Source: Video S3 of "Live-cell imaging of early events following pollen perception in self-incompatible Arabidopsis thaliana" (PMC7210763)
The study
The authors make Arabidopsis thaliana lines carrying the Arabidopsis lyrata self-incompatibility genes (AlSRK14 in the stigma, AlSCR14 in the pollen). They film compatible and incompatible pollen on living stigmas, using cut pistils held upright in agar, and follow pollen behaviour and actin in the stigma surface cells (papillae).

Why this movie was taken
It is part of the description of papilla actin after pollination. The stigma (Col-0/SRK14+Act:Venus) expresses LifeAct-Venus, an F-actin marker (green). It was dual-pollinated; the view focuses on one papilla in contact with a compatible pollen grain (C24/TURQ, wild-type C24 expressing the fluorescent protein TURQUOISE, blue). Incompatible pollen used in this assay carries AlSCR14 and RFP. Single panel; each frame is a Z-projection of a confocal stack (1 µm steps), one stack per minute. The printed clock is time after pollen deposition, 7 to 36 min. Scale bar 10 µm (printed as "10 mm" in the legend text, presumably µm).

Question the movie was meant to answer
Does the actin network of the papilla change over time after contact with compatible pollen, and if so, where and when?

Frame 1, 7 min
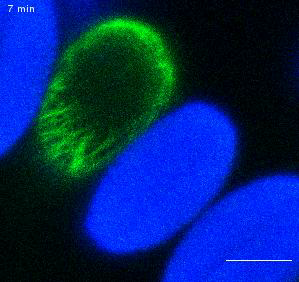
The papilla, a single elongated cell of the stigma surface, decides whether a pollen grain gets water and lets a tube through its wall. Its cytoplasm is a thin layer pressed between the plasma membrane and a large vacuole, and actin filaments there guide organelle movement and vesicle delivery. In Brassicaceae, pollen arrives dry; an accepted grain draws water from the papilla, rounds up, then germinates. Earlier work links compatible pollination to actin bundling and polarised secretion toward the grain. This papilla carries SRK14, but C24 grains lack the matching SCR14 ligand, so rejection should not be triggered. The movie tests whether acceptance locally remodels actin.

At 7 min, the papilla has a grain against its flank but shows no actin focus there. LifeAct-Venus marks a peripheral shell around a dark interior, probably the vacuole, with the strongest signal along the rounded end and the side just beyond the contact, and separate cables toward the other end. Along the contact itself the actin is comparatively faint. The grain is still a narrow ellipse, roughly twice as long as wide, so it is probably little hydrated, and no tube is visible. A second TURQUOISE grain lies close to the opposite flank, so it may also influence this cell.

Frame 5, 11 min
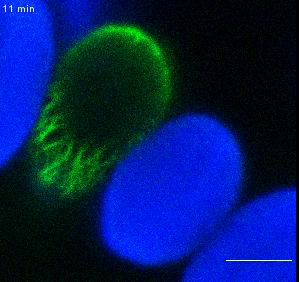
The papilla is now supplying water to the compatible grain, so acceptance is under way before any actin focus appears at the contact. From minute to minute the grain widens from about 15 to 17-18 µm while shortening by 2-3 µm, going from a narrow ellipse to a plump oval. Its projected area grows only about 4%, so most of the visible change is rounding; if the grain is equally thick in depth, volume has risen by something like a fifth. This is the expected result of water entering and the folded wall opening out. Its TURQUOISE signal also dims by about a tenth, which could reflect dilution of the cytoplasm, though bleaching or a focus change would look similar. No tube is visible.

The papilla's actin cables bend and shift between successive minutes at the end away from the dome, through movement, turnover or both. Along the grain, LifeAct-Venus remains weak and even fades, while the dome's shell thins. Because the papilla's outline also shifts, drift in the sampled depth could explain this fading, so I would not call it actin loss. Early hydration evidently does not need a visible actin patch at the contact.

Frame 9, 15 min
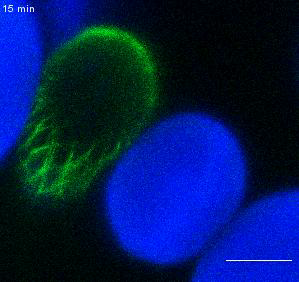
The grain keeps hydrating, but more slowly: it becomes broader and rounder, to roughly 19 µm across, compared with the rapid widening of the earlier minutes. Its length-to-width ratio passes 1.4 at about 12 min, the value compatible grains were reported to reach before germinating (PMC7210762). Water entry probably slows as the osmotic difference falls and the wall approaches its unfolded shape. No tube is visible, so the grain seems to be between hydration and germination.

In the papilla, thin LifeAct-Venus strands beside the lower part of the contact, faintly present at 7-9 min and dimmer at 10-11 min, become distinct again from about 13 min, and by 15 min one runs along the flank toward the grain. Because they return rather than appear for the first time, a change in sampled depth as the papilla shifts explains them at least as well as new cortical actin. The contact still has no actin focus, and the dome remains brightest.

Several thick bundles away from the dome can be followed for minutes while bending and shifting, so cable movement accounts for much of the rearrangement there.

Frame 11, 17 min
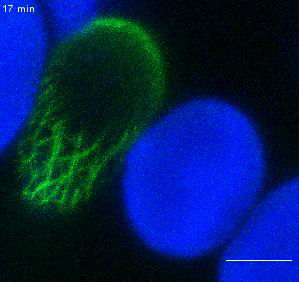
The papilla now shows a more continuous set of longitudinal actin cables, and some reach the edge of the contact with the compatible grain, but LifeAct-Venus still has no focus there. The strand along the flank near the grain persists from 15 to 17 min, becoming clearer at 16 min and then longer, with a second faint strand beside it. That persistence makes it a real cable rather than flicker. Cables in the rest of the lower cell sharpen as well, and one thick bundle extends farther toward the dome.

Because this change spans the width of the cell, it is not evidence of a response aimed at the grain. Bundling is possible, but another grain beyond the dome brightens abruptly at 17 min while the whole group shifts, so a change in sampled depth may have exposed more cortex.

The grain enlarges only slightly and shows no tube, so rapid hydration is probably nearly finished. Any preparation for germination inside it is not visible here.

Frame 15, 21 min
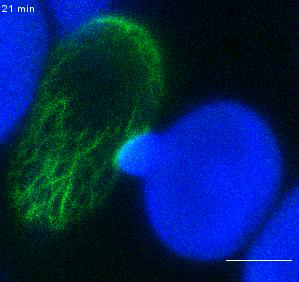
The compatible grain germinates, and the papilla now builds its first clear actin focus exactly where the emerging tube meets it. At 18 min the grain becomes pointed at the contact and a faint LifeAct-Venus edge appears there. By 19 min a blunt bulge has formed, and it reaches about 4-5 µm in length by 21 min while the actin brightens into a crescent around its tip. The grain's near side had kept a steady distance from the papilla's dome until 18 min; from 19 min it moves off, the grain's centre by about 3 µm, as the tube lengthens, so the papilla wall probably resists the advancing tip. Entry into that wall is not demonstrated.

The crescent grows as cables elsewhere show no matching increase, so this response is local, unlike the cell-wide sharpening before. Because it appears with the tube and not during hydration, pressure or tip-derived signals could trigger it; the actin may then guide secretion or reinforce the cortex. Diffuse signal over the tube may include TURQUOISE bleed-through, but the crescent is more than twice as bright as the tube behind it, so most of it is papilla actin.

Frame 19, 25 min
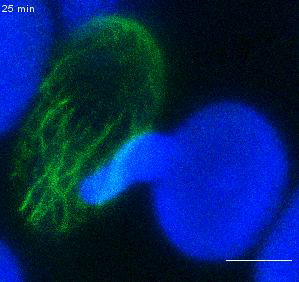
The compatible tube turns toward the papilla's base and breaks into faster growth, probably as it gets past the resistance of the papilla surface. From 21 to 24 min its broad tip creeps about 1 µm per minute; by 25 min it has advanced another 4 µm or so, as a narrower extension from a wider shoulder. The narrowing fits a tube squeezing through the outer wall. In Arabidopsis, tubes then grow between two layers of the papilla wall (PMC7462616) without entering its cytoplasm, but this projection cannot exclude growth over the surface.

The papilla's actin crescent peaks at 22 min. Its slow dimming afterwards roughly matches that of the dome, so it is largely maintained to 25 min. At 24 min a second, fainter LifeAct-Venus outline appears just ahead of it, around the narrowing tip, as if the cortex is responding to or bent by the advancing tube. By 25 min the first crescent has become a band across the shoulder while the new tip has no equally bright crescent, so the strongest focus still marks the contact or entry site. That band tracks the papilla's edge rather than TURQUOISE brightness, making bleed-through less likely. The longitudinal cables stay well defined but do not converge on the tube.

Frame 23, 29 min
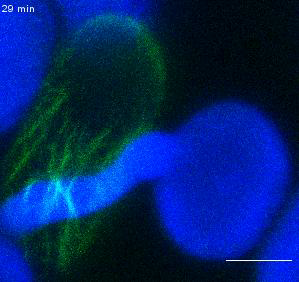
The papilla's actin is now brightest along the path of the compatible tube, which is in sustained fast growth and crosses the cell obliquely instead of heading straight for its base as I suggested. The tip advances about 3.5-5 µm per minute from 25 to 28 min and is at the field's edge by 28-29 min, while the grain body is no longer pushed away.

The cytoskeleton is not severed along this path: LifeAct-Venus cables already lying ahead of the tip now overlie the tube and can be traced on both sides of it. Within a minute of the tip arriving, they stand out about two to three times more strongly where they cross the tube than the same cables do just outside it, or than they did there before. Their filament shape rules out simple TURQUOISE bleed-through. The papilla may be adding or bundling actin against the tube, or the tube may press the cortex into a sharper, denser layer. This fits a tube growing within the wall, outside the plasma membrane, although surface growth would project similarly.

Behind the tip, the strands shift into a crossing, perhaps displaced by the tube. The band at the first contact weakens relative to the rest of the cell but is not lost, so the actin emphasis spreads from the contact onto the tube's path.

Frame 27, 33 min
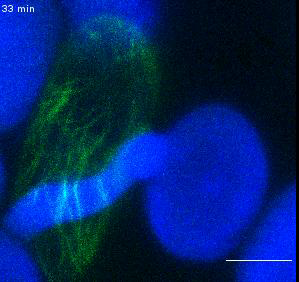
The compatible tube has stopped advancing in this view, so the sustained fast growth I described at 29 min does not visibly continue. At 3.5-5 µm per minute it should have left the field, yet its tip stays near the papilla's far side from 30 to 33 min. The tip is blunt and blurred, so the tube is probably curving around the papilla out of the sampled depth, though a real pause would look the same.

Where the tube crosses the papilla, the actin cables remain continuous on both sides and keep their local prominence: they still stand out about twice as much over the tube as cables nearer the dome. The response along the path therefore lasts for minutes after the tip has passed. The crossing at 29 min separates by 31-32 min into two nearly parallel cables, and a third strand nearer the grain strengthens by 33 min. The crossing was therefore not lasting bundling; the cables probably slide and reorganise in the cortex over or under the tube.

Elsewhere the papilla shows more fine strands and its dark interior fills in, mostly from 30 min. The grain narrows abruptly by more than 1.5 µm in that same minute, so a depth shift is likelier than cell-wide actin assembly or grain emptying.

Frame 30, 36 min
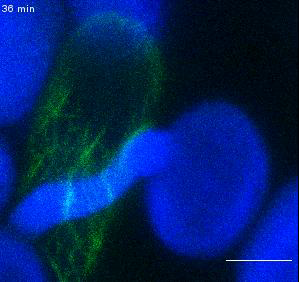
The compatible tube makes no visible headway from 33 to 36 min: its tip moves only with the papilla as the cell shifts slightly. This still fits growth around the papilla out of view, or a pause.

Two of the papilla's actin cables persist across the tube, so the cortex there stays intact, and they remain more prominent over the tube than beside it although the whole LifeAct-Venus signal is dimmer. The thinner cable between them lasts to 35 min, then is lost, as are the faint strands near the tip. Merging with the thicker neighbour is possible. However, in the same minute the fine filaments under the dome vanish and its dark interior returns with a crisp LifeAct-Venus shell, so the sampled depth probably moved back toward mid-cell. I would not call this depolymerisation.

The actin edge along the tube's shoulder at the first contact, weak but present throughout these minutes, looks sharper at 36 min. It may be cortex bent around the tube and seen edge-on. Overall, the papilla's clear local actin responses came first at tube emergence, building from 18 to 22 min, and then along the tube's path from 26 min, rather than during hydration.

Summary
A stigma papilla controls pollen by releasing water and then letting a tube penetrate its wall; its cortical actin can support local secretion. Here the papilla accepted a compatible C24 grain. From 7 to about 15 min the grain took up water, widening from about 15 to 19 µm as it rounded, while LifeAct-Venus showed no focus at the contact. Longitudinal cables sharpened across the lower papilla at 16-17 min, possibly through a depth change. The tube emerged at 18-19 min, and actin brightened into a crescent around its tip, peaking near 22 min and then dimming about as fast as the rest of the cell until 25 min. The grain's centre was pushed back about 3 µm, suggesting that the papilla surface resisted. After slow advance to 24 min, the tube narrowed and grew at 3.5-5 µm per minute obliquely across the papilla. From 26 min the cables it crossed stood out two to three times more strongly over the tube than beside it, and stayed continuous on both sides. From 30 to 36 min the tip made no visible headway, having paused or curved out of view. Growth inside the wall is likely from other work (PMC7462616), but was not resolved here.

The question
Yes, in two places. At the contact, a focus is absent at 7-17 min, a faint edge at 18 min and a crescent at 19-22 min; it becomes a band at the tube's shoulder by 25 min, weaker but still present at 36 min. Along the tube's path, cables become locally prominent within a minute of the tip's arrival at 26 min and remain so, fading slowly, to 36 min. Comparing 15 with 21 min, and 25 with 27 min, shows the two changes best. Neither accompanies hydration. Cell-wide cable changes are unreliable because sampled depth shifts and signal dims. This single papilla has no internal control. In a companion movie of the study a second compatible grain also gains bright contact actin as its tube emerges at 19-22 min, although a thin edge is already there at 15-16 min; in another, an RFP grain's short tube meets a papilla without any comparable crescent. These are single examples.

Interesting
The actin crescent coincides with the tube pressing on the papilla and pushing the grain away. The authors propose mechanical pressure as the trigger, with a compatibility signal as the alternative (PMC7210762). The RFP grain's short tube, touching without a crescent, hints that contact alone may not suffice, though its force is unknown. Confidence in the timing is high, in the cause low. Indenting papillae with an inert microneedle, or blocking germination after hydration, would separate these.

The tube accelerates about three- to fourfold as it narrows near 25 min. It may be escaping wall resistance, or simply maturing into fast growth. Confidence in the change is moderate because the path may tilt in depth. Three-dimensional tracking with wall and plasma-membrane markers, in papillae with altered wall stiffness, would test this.

Papilla cables gain contrast only where the tube lies beneath or above them, and a crossing there at 29 min separates by 31-32 min. The cortex may recruit or bundle actin along the tube, or be pressed into a thinner, sharper layer while cables slide. The enhancement and continuity are fairly certain; the cause and the side of the tube they occupy are not. Orthogonal sections with a membrane marker and a cytosolic reference, plus photobleached marks on cables, would distinguish recruitment from compression and sliding from reassembly.

